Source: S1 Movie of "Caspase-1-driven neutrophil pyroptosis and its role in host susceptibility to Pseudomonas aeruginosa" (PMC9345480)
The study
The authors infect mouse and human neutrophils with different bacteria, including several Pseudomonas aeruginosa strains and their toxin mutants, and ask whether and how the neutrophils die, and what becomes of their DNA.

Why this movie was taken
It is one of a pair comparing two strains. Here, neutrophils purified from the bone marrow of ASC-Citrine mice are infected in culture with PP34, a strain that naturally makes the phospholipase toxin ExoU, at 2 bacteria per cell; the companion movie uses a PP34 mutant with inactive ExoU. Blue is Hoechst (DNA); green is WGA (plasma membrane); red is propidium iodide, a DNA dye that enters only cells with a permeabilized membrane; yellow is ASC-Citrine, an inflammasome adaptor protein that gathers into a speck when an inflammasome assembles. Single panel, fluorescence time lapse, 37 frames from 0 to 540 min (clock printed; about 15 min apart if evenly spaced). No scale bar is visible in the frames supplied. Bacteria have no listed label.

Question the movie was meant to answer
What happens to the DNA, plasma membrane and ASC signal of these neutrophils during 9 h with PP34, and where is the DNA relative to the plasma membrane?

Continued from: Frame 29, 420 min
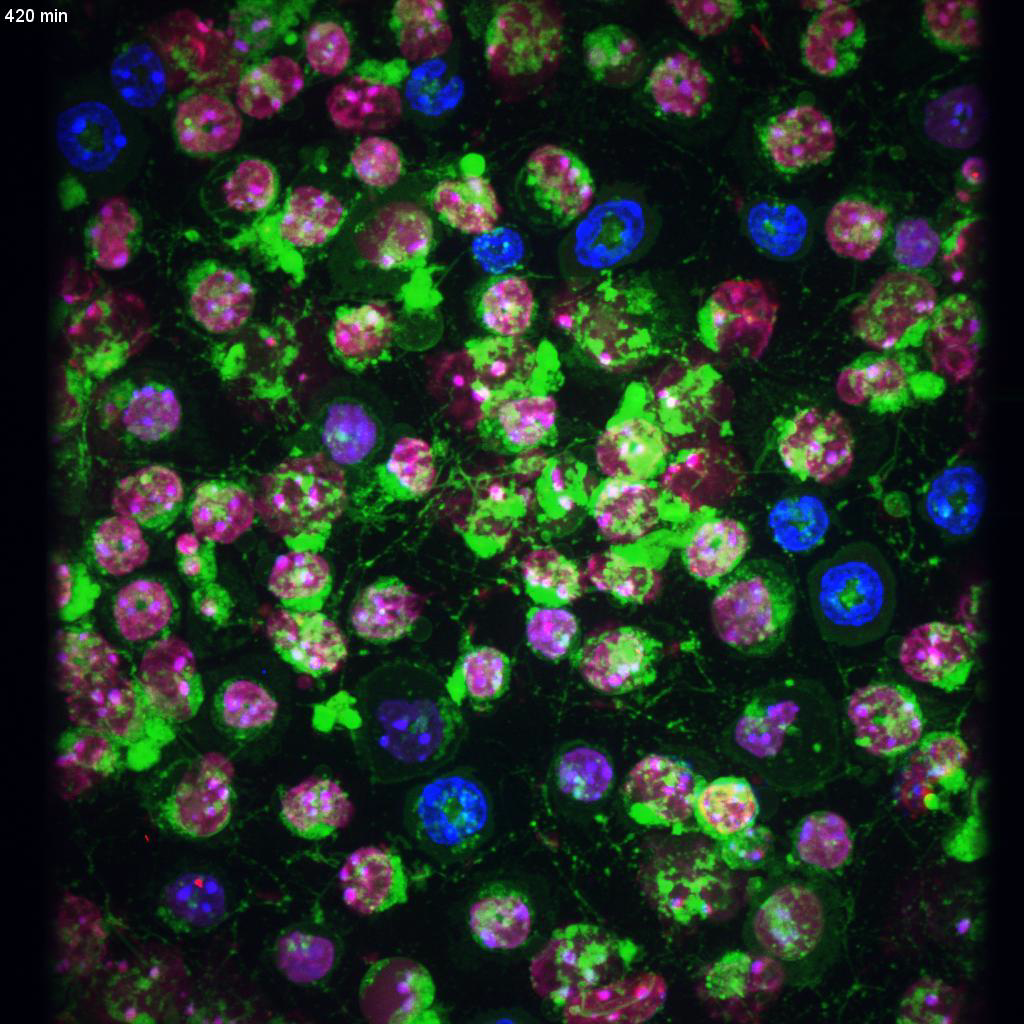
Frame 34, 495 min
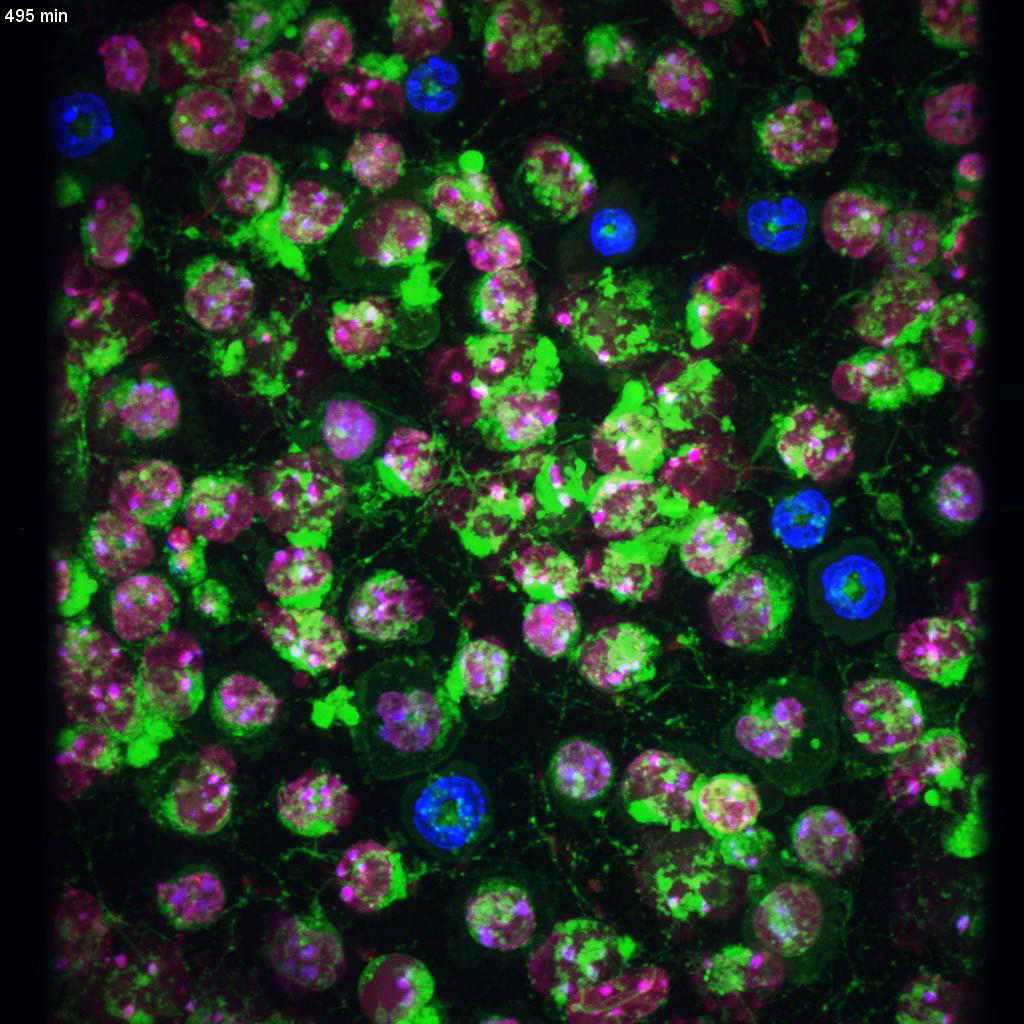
The last intact neutrophils keep falling, now slowly: about four clear ones become propidium iodide-positive in 75 min, leaving roughly seven that exclude it. These few may have escaped an effective ExoU dose, since the rest of the field has lysed.

One survivor above the central cluster shows how abrupt a nuclear change can be. It keeps a broad ring nucleus through 480 min, then by 495 min the nucleus is far smaller, smooth and rounded, yet unstained, and the surrounding WGA outline has faded. The cell may be rounding up and moving, or showing ion imbalance or early membrane injury before detectable dye entry.

After lysis, DNA swells and then escapes. A nucleus near the lower edge, compact and fully stained at 420 min, covers about 1.8 times that area by 495 min: it pales around three or four foci, and a dim haze of both DNA dyes spreads outside its WGA-marked rim. The step from full dye entry to DNA outside the rim takes about an hour here, consistent with chromatin swelling that breaks the nuclear envelope and then passes the plasma membrane, as described for trap release in other neutrophils (PMC6138659). In the two spread cells followed earlier, DNA still lies inside WGA-marked veils. No clear new ASC speck accompanies these deaths.

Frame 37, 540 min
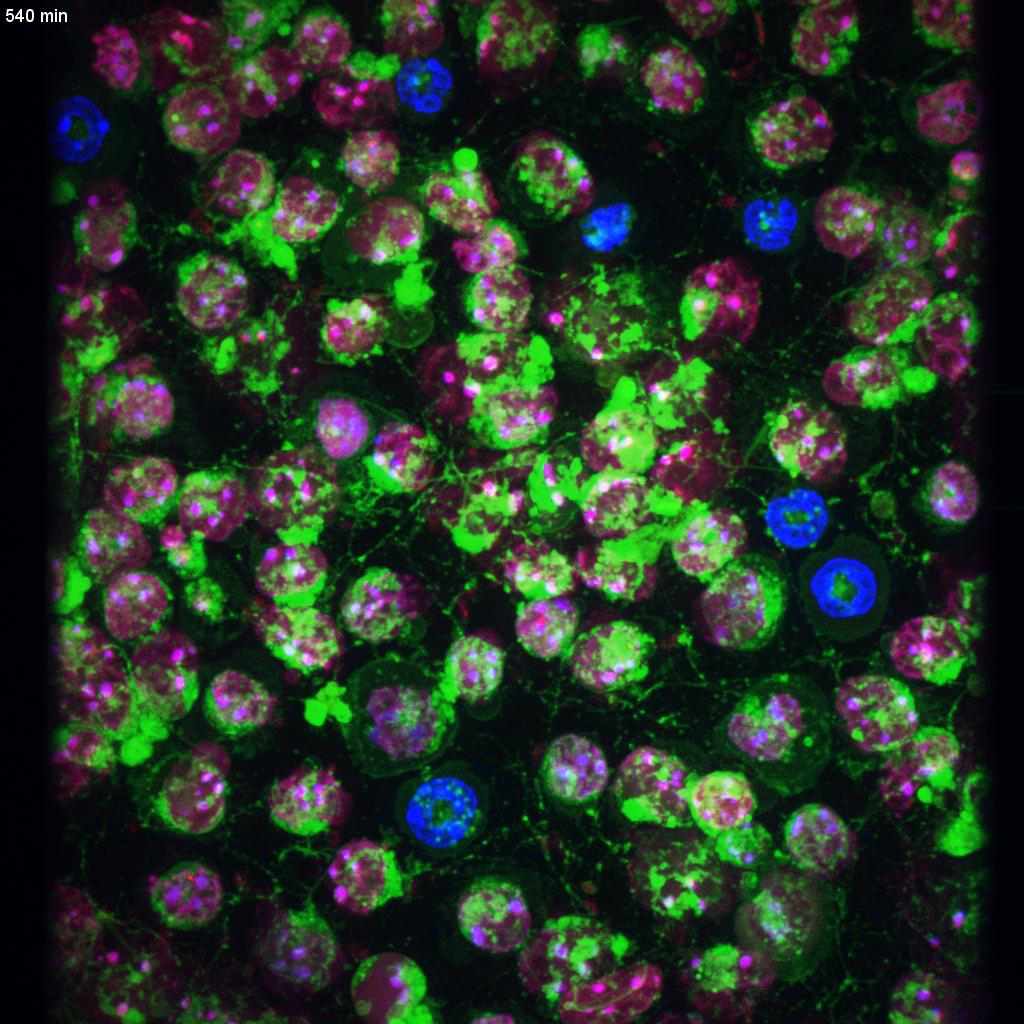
Membrane killing has nearly stopped: all seven neutrophils that excluded propidium iodide at 495 min still do, most with ring or lobed nuclei. They may have received little active ExoU or resist it better. The survivor whose nucleus became small and smooth changes shape at each time point, becoming notched and then lobed while staying sealed, so it is probably rounding up and moving rather than lysing.

In cells already lysed, chromatin continues to loosen. Near the lower right, a nucleus that kept a rounded, stained outline through 525 min is pale and blurred and covers about 1.6 times that area by 540 min, within a single 15-min step, perhaps because its nuclear envelope failed. The DNA of the two spread cells followed earlier widens by about a fifth since 495 min but remains inside their WGA veils. Histone modification or proteases could cause this loosening, but neither is visible here.

Elsewhere the DNA has left the cell body. The swollen nucleus near the lower edge is wrapped in a dim DNA haze beyond its WGA rim, and the oldest corpses in the central cluster have merged into pale clouds with scattered bright foci and WGA fragments. These clouds look like diffuse, local traps, not long threads. Over 9 h, membrane permeabilization is thus widespread, and no ASC speck is clear.

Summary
ExoU is a phospholipase that bacteria inject into host cells, where host ubiquitin activates it to attack membrane lipids (known from other work). Here, mouse neutrophils lost their membrane barrier one at a time. At 0 min most excluded propidium iodide, and about ten were already stained, probably from purification. About a dozen more leaked by 120 min. Lysis then sped up, with roughly 15 cells between 120 and 195 min and nearly 30 between 195 and 270 min. It slowed as intact cells ran out, and seven still excluded the dye at 540 min. That timing fits cumulative toxin damage, but ExoU is not visible, and culture death could contribute.

Nuclei often contracted around dye entry, with ring or lobed forms becoming compact. A few broke into apoptotic-looking globules. Later the stained nuclei widened and paled around persistent dense foci. In a central cell lysed at 90 min, DNA passed the WGA rim by 105 min; in a lower one lysed by 420 min, it took about an hour. The oldest corpses ended as broad, dim DNA clouds extending past their WGA-rich remnants.

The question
Membrane permeabilization is clear: most cells exclude propidium iodide at 0 and 90 min, many admit it by 270 min, and nearly all do by 420–540 min. DNA first condenses, then loosens, and in many early-killed cells it spreads outside the WGA-marked body, in both DNA dyes, as a diffuse local cloud. In other lysed cells, such as the two spread ones below the central cluster, it is still inside the WGA veil at 540 min. This fits extracellular trap release at different stages. A projected view cannot prove that every cloud is outside a membrane too faint to see, but a separate three-dimensional view of PP34-infected cells at 3 h also shows DNA spread far from a WGA-bright body. No clear ASC speck appears: the rare spots resemble DNA dye.

The companion movie with inactive ExoU helps. Its neutrophils also become permeable almost everywhere by 540 min, though more slowly, so ExoU activity is not needed for membrane loss. But yellow ASC specks are frequent there and DNA mostly stays in rounded, WGA-bounded bodies. Of cells already stained at 270 min, about 40% widen their DNA by more than a fifth by 540 min here, against about 5% there. Active ExoU thus goes with spreading DNA without specks. Work with another ExoU-positive strain likewise reports extruded traps (PMC11984736).

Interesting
1. Nuclei contract, then swell and spill while dense foci persist. Dispersal of open chromatin that leaves heterochromatin compact, with nuclear envelope failure, could explain this. I am fairly sure of the sequence and unsure of the cause. Lamin B1 and citrullinated histone imaging, with PAD4 or protease inhibitors, would test it.

2. Seven cells stay sealed for 9 h. They could have escaped injection, resist ExoU, or belong to another maturation stage or cell type; some change nuclear shape, so they are not inert. Their survival is clear, its reason unknown. An injection reporter combined with Ly6G and maturation markers would separate these options.

3. WGA-positive threads and puncta accumulate between dying cells, while the released DNA is a diffuse haze. The threads could be retraction fibres, shed membrane or granule glycoproteins; faint DNA on them cannot be excluded. DNase treatment, a membrane-lipid dye and granule-protein staining would distinguish them.

